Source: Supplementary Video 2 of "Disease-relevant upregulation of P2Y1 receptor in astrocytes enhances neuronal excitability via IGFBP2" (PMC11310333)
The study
The authors use male mice that overexpress the P2Y1 receptor, a Gq-coupled purinergic receptor, only in astrocytes (AstroP2Y1OE mice), and ask how this affects astrocytes and neighbouring neurons.

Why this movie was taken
It is the astrocyte channel of a two-colour, two-photon calcium recording in an acute hippocampal slice (stratum radiatum of CA1). Astrocytes express GCaMP6f from a virus (shown in grey, brighter when calcium rises); the neuronal channel (jRGECO1a) is in a separate video. The genotype is not given in the caption; it is probably AstroP2Y1OE, as in the matching figure. Single optical plane, one panel, 300 frames 0.3 s apart, clock 0.0 to 89.7 s. Scale bar 20 µm. The Schaffer collaterals are stimulated electrically through an electrode about 250–300 µm from the field; closed circles appear on the frames during stimulation. In the matching figure this was 40 Hz, 0.06 mA for 2.5 s, at frames 101–108 (about 30–32 s); the movie probably uses the same timing.

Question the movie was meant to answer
Does astrocyte calcium change around the stimulation, and if so where, when and how much?

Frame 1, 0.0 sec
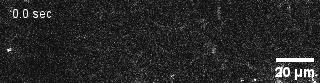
These astrocytes sit in CA1 stratum radiatum, where each fills its own territory with fine processes that wrap the synapses made by Schaffer collateral axons on pyramidal-cell dendrites. Astrocytes fire few or no action potentials; their excitability lies largely in calcium. In other work, transmitters acting on Gq-coupled receptors drive phospholipase C to make IP3, which releases calcium from the endoplasmic reticulum, mainly through IP3R2 in astrocytes. P2Y1 feeds this pathway when it binds ADP, formed as extracellular enzymes break down released ATP. Overexpressing it, as these astrocytes probably do, could make them more responsive to purines released during activity, or more active without any stimulus. The experiment tests this by driving the Schaffer collaterals with a brief train, probably near 30 s, and leaves a long baseline for spontaneous events.

At this first moment the astrocytes are mostly at rest: GCaMP6f is barely above noise, so cytosolic calcium is low and cell bodies and branches cannot be outlined. A few faint patches, including a small one low in the close-up, may be processes or part of a soma with slightly higher calcium or more indicator. The compact bright spots could equally be autofluorescent deposits; a single frame cannot separate these.

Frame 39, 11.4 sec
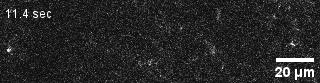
The astrocytes are not silent at rest: well before the expected stimulation, small parts of their arbors raise calcium independently. By 11.4 s a spot with a core about 3 µm long has lit up near the scale bar, where GCaMP6f had been at noise level, and a fainter patch shows lower in the middle of the field. Other faint patches came and went, one site apparently brightening twice about 6 s apart, and none grew into a spreading wave.

This scale fits microdomain events in fine processes. In other work these arise from local IP3-driven store release, calcium entry across the membrane or mitochondrial efflux; ambient purines acting on extra P2Y1 could promote them here, but nothing yet shows that.

The bright spots along the lower edge at 0 s have faded, so they were probably calcium signals rather than deposits. The steady spot far from the scale bar persists and could still be autofluorescence; the lasting faint patches may be a soma or thick branches.

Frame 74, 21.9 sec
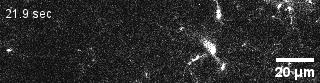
At least one astrocyte has moved from isolated microdomains to a cell-wide calcium rise, still about 8 s before the expected stimulation and with no stimulation mark, so this looks spontaneous. A branch and nearby process spot bright at 16.8 s dimmed again, as the earlier local events did. Then two branches of the central astrocyte brightened by 20.1 s while its soma stayed faint; by 21.9 s the soma, about 8 µm long, and the branches leading to it were bright. The lasting faint patch was therefore a soma.

This process-first order suggests that calcium built up in the branches, then recruited the soma, probably by IP3 receptors amplifying release once enough branches were active. A second route, separate ignition of the soma, is not excluded.

Processes near the upper edge had already risen by 18.3 s. Shared purines, gap junctions or coincidence could link these sites. The far-left spot barely changed, favouring autofluorescence.

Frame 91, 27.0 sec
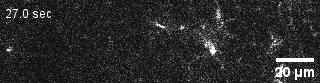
The central astrocyte's spontaneous elevation turns out to be a series of bouts rather than one plateau, still with no stimulation mark. Its soma peaks near 22.2, 24.0 and 26.4 s and loses more than half of each rise in between. By 27.0 s the lower-left branch has nearly faded, while part of the soma stays bright. Repeated release through IP3 receptors, each time cut short by receptor inactivation and SERCA uptake, could produce such an oscillation.

The arbor farther left takes part, but late: its stem peaks at 22.8, 25.5 and 27.0 s, roughly 0.6-1.5 s after each somatic peak, so it tends to be bright when the soma is dim. Structures in the neuronal channel recorded at the same time show no matching change, so focus shifts are an unlikely cause. Calcium or IP3 spreading outward could explain the lag if this arbor belongs to the same cell; two loosely linked oscillators are the alternative.

Activity also moves between sites: processes near the upper right fade by about 25 s, and a separate patch above the scale bar appears by 26.1 s. With no continuous front linking them, independent events seem likelier than a field-wide wave. Purinergic drive remains possible but untested.

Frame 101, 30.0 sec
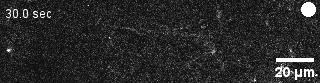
The astrocytes nearly complete their spontaneous calcium decline just as Schaffer collateral stimulation begins. The central soma and lower-left branch show one more, weaker bout near 28.8 s, and the soma is only faintly visible at 30.0 s; the neighbouring arbor and the patch above the scale bar fade earlier. This staggered recovery fits SERCA and plasma-membrane pumps clearing calcium faster than the stores release it. A small process spot near the upper process still flickers at 29.4 s, so local activity has not stopped.

The stimulation mark is absent at 29.7 s and present at 30.0 s, and the neurons answer in that same frame: jRGECO1a jumps across the field in the neuronal channel. The astrocytes show no clear evoked rise yet, as expected if transmitter must first act through Gq and IP3. In other work, Schaffer-evoked astrocyte calcium starts within hundreds of milliseconds and peaks after 1-3 s (PMC4444818).

A faint, thin process now seems to run toward the central astrocyte, but it follows a dendrite that brightens in the neuronal channel in this frame, so it is probably neuronal signal leaking through. Any coming response will start from a low but recently active state, with stores perhaps partly depleted.

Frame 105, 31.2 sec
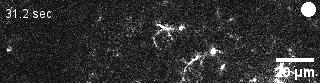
The astrocytes now respond to Schaffer collateral stimulation: separate arbors raise calcium almost together, about 1.2 s after the neurons began to respond. GCaMP6f stays near baseline at 30.3 s. By 30.6-30.9 s, small spots appear along the lower edge and faint processes emerge elsewhere. By 31.2 s, a compact site at the edge of the central soma and a roughly 20 µm branch leading away from it are bright, as are an outlying spot, a branched arbor above and processes near the scale bar. The steady far-left spot barely changes, arguing against a field-wide focus or brightness shift.

Sites about 20 µm apart jump within one 0.3 s frame, which favours parallel activation by transmitter released across the field over a slow wave spreading between cells. Glutamate or ATP-derived ADP probably drives Gq-IP3 store release, with each arbor igniting once release becomes self-amplifying; direct calcium entry could contribute. In other work, astrocytes without extra P2Y1 also respond to Schaffer trains within hundreds of milliseconds (PMC4444818), so this delay does not by itself point to P2Y1, and no control is shown here.

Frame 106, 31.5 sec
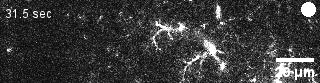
The central astrocyte's evoked calcium rise now fills its soma, one frame after its lower-left branch lit up and with the train still on. At 31.2 s only a compact spot at the soma's edge was bright. By 31.5 s a roughly 10 µm cell body is bright, and a process joins it to a spot about 10 µm away that was already active. Branches and an outlying site thus led, with the soma following, as IP3 receptors amplifying release between active sites would predict.

Filling about 10 µm within 0.3 s is fast for a single travelling calcium wave, so several release sites probably fired together. A small focus shift could add to the apparent speed, but structures in the neuronal channel keep their position and form across these frames, which makes a large shift unlikely.

Recruitment continues elsewhere: a process near the upper edge lights up, the neighbouring arbor fills finer branches, and thin processes above the scale bar begin to rise. The left part shows only scattered spots, so the response is patchy.

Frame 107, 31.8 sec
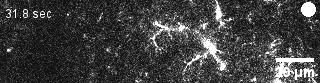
The evoked calcium rise is still recruiting astrocyte territory while the train continues, and most active sites are still climbing or at their peak. The process near the upper edge, about 7 µm long a frame ago, now reaches the edge and is bright down to a fork of thin branches below it. The thin processes above the scale bar brighten again, and the neighbouring arbor's long descending branch reaches its peak. Continued transmitter release feeding Gq-IP3 store release would sustain this, with released calcium sensitising neighbouring IP3 receptors.

In the central astrocyte, the soma and the process to the outlying spot brighten further, and the bright zone widens toward the upper arbor, leaving only a faint gap of a few micrometres. That arbor shows no soma of its own in this plane and its nearest site lies about 16 µm from the central soma, so it may be a branch of the same cell rather than a neighbour.

Only the farthest tip of the lower-left branch has begun to fall, after leading at 31.2 s. Thin processes have little volume and much membrane, so pumps could clear them first. No front crosses the gap between the upper process and the soma, so parallel activation still fits best.

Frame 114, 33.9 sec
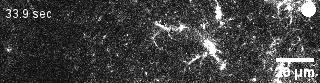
The astrocytes' evoked response moves into a second phase: one territory joins late, and the response as a whole peaks. At the upper right, GCaMP6f rises along the edge by 32.1 s, and by 32.4 s a branch about 5 µm long is bright; it stays so to 33.9 s. This arbor ignites about 2 s after stimulation began, so thresholds or transmitter exposure probably differ between territories. Spread from an active cell just outside the field is also possible.

Across the field the signal is highest near 32.1-32.4 s. The central soma and the upper-edge process then hold close to their peak, although they are bright enough to saturate the display in part, which would hide small changes. The outlying spot and the neighbouring arbor's trunk already slip by about a tenth to a sixth, and its fine branches by about a third. This graded loss favours early clearance in thin processes over a focus shift.

The stimulation mark is still present at 33.9 s, beyond the expected 2.5 s, and jRGECO1a in the neuronal channel stays raised as well. The drive has therefore probably not ended, and this early fading occurs during continuing neuronal activity.

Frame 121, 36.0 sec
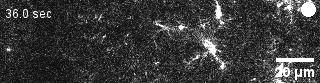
The astrocytes enter an uneven recovery while neuronal drive still seems to be on: fine processes lose calcium fastest, and the central soma and upper-edge process lose little. The mesh of thin processes above the scale bar thins after about 34.5 s and has lost about half its rise by 36.0 s. The late upper-right branch also shortens toward the edge. The neighbouring arbor's thin descending branch is almost gone, leaving a compact bright site and a dimmer stem, and the central cell's lower-left branch is down to about half.

Gradual fading over 1-2 s, beside a nearly steady upper-edge process, favours pumps clearing high-surface, low-volume processes over a focus shift. Waning receptor drive could add to it: in other work, astrocyte calcium also fell after about 3 s of continuing Schaffer stimulation, which the authors attributed to possible mGluR desensitisation and store depletion (PMC4444818). The soma probably stays high through continued IP3-driven release or slower clearance of its larger volume. The weak rise in the left territory persists as faint process fragments.

The stimulation mark persists 6 s after onset, and jRGECO1a in the neuronal channel is as high as at the start, so the train is probably longer than the figure's 2.5 s.

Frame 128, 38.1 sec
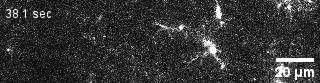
The astrocytes' evoked calcium keeps falling across most of the field, and the end of the stimulation, between 37.5 and 37.8 s, brings no visible break in that decline. The central soma keeps about three quarters of its rise and the upper-edge process and the soma's compact site even more. The neighbouring arbor's bright site and stem, the outlying spot and the upper-right processes are down to roughly half, and the lower-left branch to less. The weak fragments in the left territory become sparser.

The neurons make the contrast clear: jRGECO1a stays raised for as long as the mark is shown, then drops within a frame or two of its end. The drive therefore probably lasted about 7.5 s rather than 2.5 s, and roughly half of the field's astrocyte response was lost while it was still on. Desensitising receptors, partly emptied stores or stronger pumping could all cause such a decline.

Only about half a second has passed since the drive ended, too little to say how long calcium outlasts it, since clearance and GCaMP6f's own decay would hide a quick stop. A soma that stays high would fit strong Gq signalling, but this movie cannot assign it to P2Y1.

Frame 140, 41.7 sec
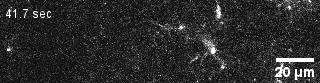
The central astrocyte's soma now clearly follows the rest of the field into recovery, about 10 s after it filled and up to 4 s after the stimulation mark went off. Its calcium has been slipping since about 35 s and falls steadily through this interval, to a little under half of its peak rise at 41.7 s. The fall is uneven: the part toward the neighbouring arbor dims and turns patchy, while a compact site about 3-4 µm long at the opposite end keeps about three quarters of its rise. The process to the outlying spot thins, the neighbouring arbor's stem fades faster than its bright site, and the upper-edge and upper-right processes weaken. The left territory's weak fragments are nearly gone.

With the neurons no longer driven, their jRGECO1a signal falling over the same seconds, the somatic calcium probably loses its supply of fresh IP3, and SERCA and plasma-membrane pumps win. The remaining bright sites could have denser release sites or slower clearance, but a thicker structure or more indicator in the plane would look similar. The decline is smooth in every structure, with no shared step, so a focus shift is not needed to explain it.

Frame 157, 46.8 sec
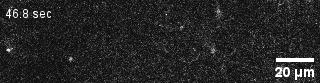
The astrocytes clear most of their evoked calcium over these 5 s, returning close to baseline about 15 s after the response ignited. The central cell's lower-left branch is almost gone by 43.5 s, the wider soma and the process to the outlying spot fade by about 44.4 s, and the compact somatic site shrinks steadily to a faint remnant. The neighbouring arbor's bright site declines too. The upper-edge process is among the slowest: it falls gradually, passes half of its peak rise near 43 s and is only faint by 46.8 s.

GCaMP6f itself decays within about a second, so this slower, staggered fall probably reflects waning IP3-driven release, with SERCA and plasma-membrane pumps winning at different times in each compartment. The compact site's dimming shows that its brightness was largely calcium, not just concentrated indicator. The far-left spot stays bright, arguing against bleaching or a field-wide loss of focus.

At 46.8 s a spot about 2-3 µm wide appears in the quiet left territory, possibly a new local microdomain event, though one frame cannot establish that.

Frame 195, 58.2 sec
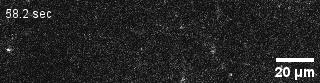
The astrocytes settle into a low-calcium state with scattered local activity: the evoked response is over, and no arbor ignites again in these 11 s. The left-territory spot from 46.8 s is gone by 48.6 s, consistent with a brief microdomain event. Others follow at separate sites: along the lower edge at 50.7 s, in a thin curved process below the central soma at 52.5 s, near the upper right at 54.3 s, and along the lower edge again by 58.2 s. None spreads into a soma.

Fine processes can therefore still signal while cell-wide release stays off, probably because IP3 has fallen; partly depleted stores or inactivated IP3 receptors could also raise the threshold.

The upper-edge process is back at the level it had in the first 10 s of the movie, apart from a slight excess early in the interval. It and the small remnants at the central soma and neighbouring arbor then hold roughly steady, so what is still visible probably reflects resting GCaMP6f in thicker structures rather than unfinished clearance.

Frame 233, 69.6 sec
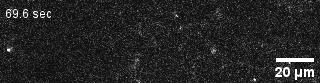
Astrocyte activity is becoming larger again without stimulation, about 30 s after the mark went off. A knobbly stretch of process about 8 µm long, roughly 40 µm from the central soma toward the quiet left territory, is at background at 65.7 s, peaks near 68 s and is dimmer by 69.6 s. A spot in line with it at the lower edge comes first: it is rising by 66.6 s, about 0.9 s before the stretch, and also fades first. Both probably belong to one branch crossing the plane, with calcium release spreading along it at roughly 10 µm per second, a pace that one release site igniting the next could give. Enough IP3 was evidently present to recruit a branch segment but no soma. The steady central remnant and far-left spot argue against a focus shift.

Smaller events continue elsewhere: a thin curved process lights at 60.0 s and faintly again at 63.9 s, when a second process above it also brightens, and spots flicker near the scale bar. The sites are scattered and no front links them, so independent local release fits best. Stores here can evidently still release calcium. Ambient purines could contribute, but nothing identifies the trigger.

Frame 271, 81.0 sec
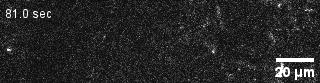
The astrocytes shift their spontaneous activity back to the territories that answered the stimulation, still without a cell-wide rise. The branch segment active near 68 s is at background by 70.8 s, just as fine branches of the neighbouring arbor light briefly at 70.5-71.1 s. A faint group of processes next to them is visible from about 71.4 to 74.5 s and gone by 75.3 s.

The largest events are at the other end. A short upper-right process flickers from 75.3 s, and at 77.4-77.7 s a roughly 10 µm stretch of the branch above it lights with it, while another branch beside the scale bar peaks over 77.4-78.3 s. Both fade within about a second. Small sites then light nearer the central astrocyte: one beside the neighbouring arbor at 78.3-79.2 s and one above the soma at 80.4-81.0 s. A branch above the scale bar and several upper-right spots are active by 81.0 s.

Repeated local IP3-driven release, perhaps from refilled stores, would fit; shared purinergic drive remains a guess. No continuous front links the sites. The steady far-left spot argues against a field-wide focus change, and the upper-edge process stays faintly visible throughout, as expected of resting GCaMP6f.

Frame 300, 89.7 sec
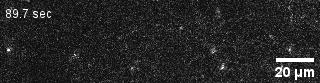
The central astrocyte and the arbor beside it end the movie with another cell-wide calcium rise, about 45 s after the stimulation mark went off. The neuronal channel stays flat, so it is probably spontaneous. It comes in bouts, as the rise before stimulation did: the soma peaks near 81.9, 84.3 and 87.6 s. In the first bout compact sites, the spot linked to the soma and the upper-edge process light with part of the soma. In the second the soma is full by 84.0 s, and its lower-left branch and the arbor's stem and fine branches follow at 84.6-85.2 s. A third, weaker bout relights the arbor's fine branches, about 13 µm across, at 87.0-87.6 s. Most sites fade by 88.8 s, but the spot linked to the soma flares alone near 89.4 s.

Stores were therefore not lastingly depleted. IP3 receptor inactivation and SERCA uptake could end each bout. Soma before branches argues against branch-to-soma recruitment as a rule, and the arbor trailing the soma suggests spread within one cell or coupling between two; shared purines are also possible.

Overall, stimulation evoked a fast, patchy, longer rise on top of spontaneous activity; without a control, neither can be assigned to P2Y1.

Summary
Astrocytes in stratum radiatum signal largely through calcium; in other work, transmitters acting on Gq-coupled receptors such as P2Y1 raise IP3, which releases calcium from the endoplasmic reticulum. Here they were active before stimulation: small process sites flickered, and the central astrocyte had a cell-wide rise from about 20 s, in bouts peaking near 22, 24 and 26 s, that had nearly cleared by 30.0 s, when the stimulation mark and the neuronal response began. Spots appeared by 30.6-30.9 s, separate arbors lit together by 31.2 s, and the central soma filled by 31.5 s. An upper-right territory joined near 32.1-32.4 s. The field-wide signal peaked there and then fell to about half by 37.5 s although the neurons were still driven; fine processes fell first, while the central soma and upper-edge process stayed high until about 38-40 s. Most calcium had cleared by 46.8 s, probably as IP3 waned and pumps won. Only local events followed until a second, probably spontaneous rise from 81.6 to about 88 s, again in bouts, in the central astrocyte and the arbor beside it. The left territory showed only weak or local signals.

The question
Partly answered. Astrocyte calcium clearly rises around stimulation: it is near baseline at 30.0 and 30.3 s, bright across several territories at 31.2-31.5 s, at its peak near 32.4 s, and mostly back to baseline by 46.8 s. The rise is strongest in the central soma and branches, the neighbouring arbor, and the upper-edge and upper-right processes. It is weak on the left, although the neurons there respond as they do elsewhere. In field-average brightness the spontaneous rises near 20-27 and 82-88 s reach only about 28% and 15% of the evoked peak. These ratios are rough, because the brightest structures saturate the display and no ΔF/F is given. The mark and the raised jRGECO1a signal both last about 7.5 s, so the drive was probably longer than 2.5 s. One trial cannot wholly exclude coincidence, and without control astrocytes or a P2Y1 blocker the response cannot be assigned to P2Y1.

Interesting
First, the astrocyte response declined while neuronal calcium stayed high, and fine processes fell before soma and upper-edge process. In other work, astrocyte calcium also fell during sustained Schaffer stimulation, perhaps through receptor desensitisation and store depletion (PMC4444818); stronger clearance in thin processes could add to it. Fairly confident in the order, less in the cause; test with pump inhibitors, IP3 uncaging and trains of different length.

Second, both spontaneous rises came in bouts about 2-3 s apart, and the neighbouring arbor's stem trailed the central soma by about 0.6-1.5 s. That arbor has no soma in this plane and starts about 16 µm from the central one, so it may be a branch of the same cell; otherwise gap junctions or shared purines could link two cells. Moderate confidence in the timing, low in the cause; test with single-cell dye filling, connexin 30/43 deletion, an ATP sensor and P2Y1 antagonist.

Third, the spot linked to the central soma lit before the soma filled at about 20 and 31.2 s, lit with part of it at 81.9 s, stayed nearly dark in the 84.3 s bout, and flared alone near 89.4 s. It may be a preferred but semi-independent release site, though a thicker structure could mimic this. Low to moderate confidence; test with volumetric imaging, a calcium-insensitive marker and IP3R2 deletion.

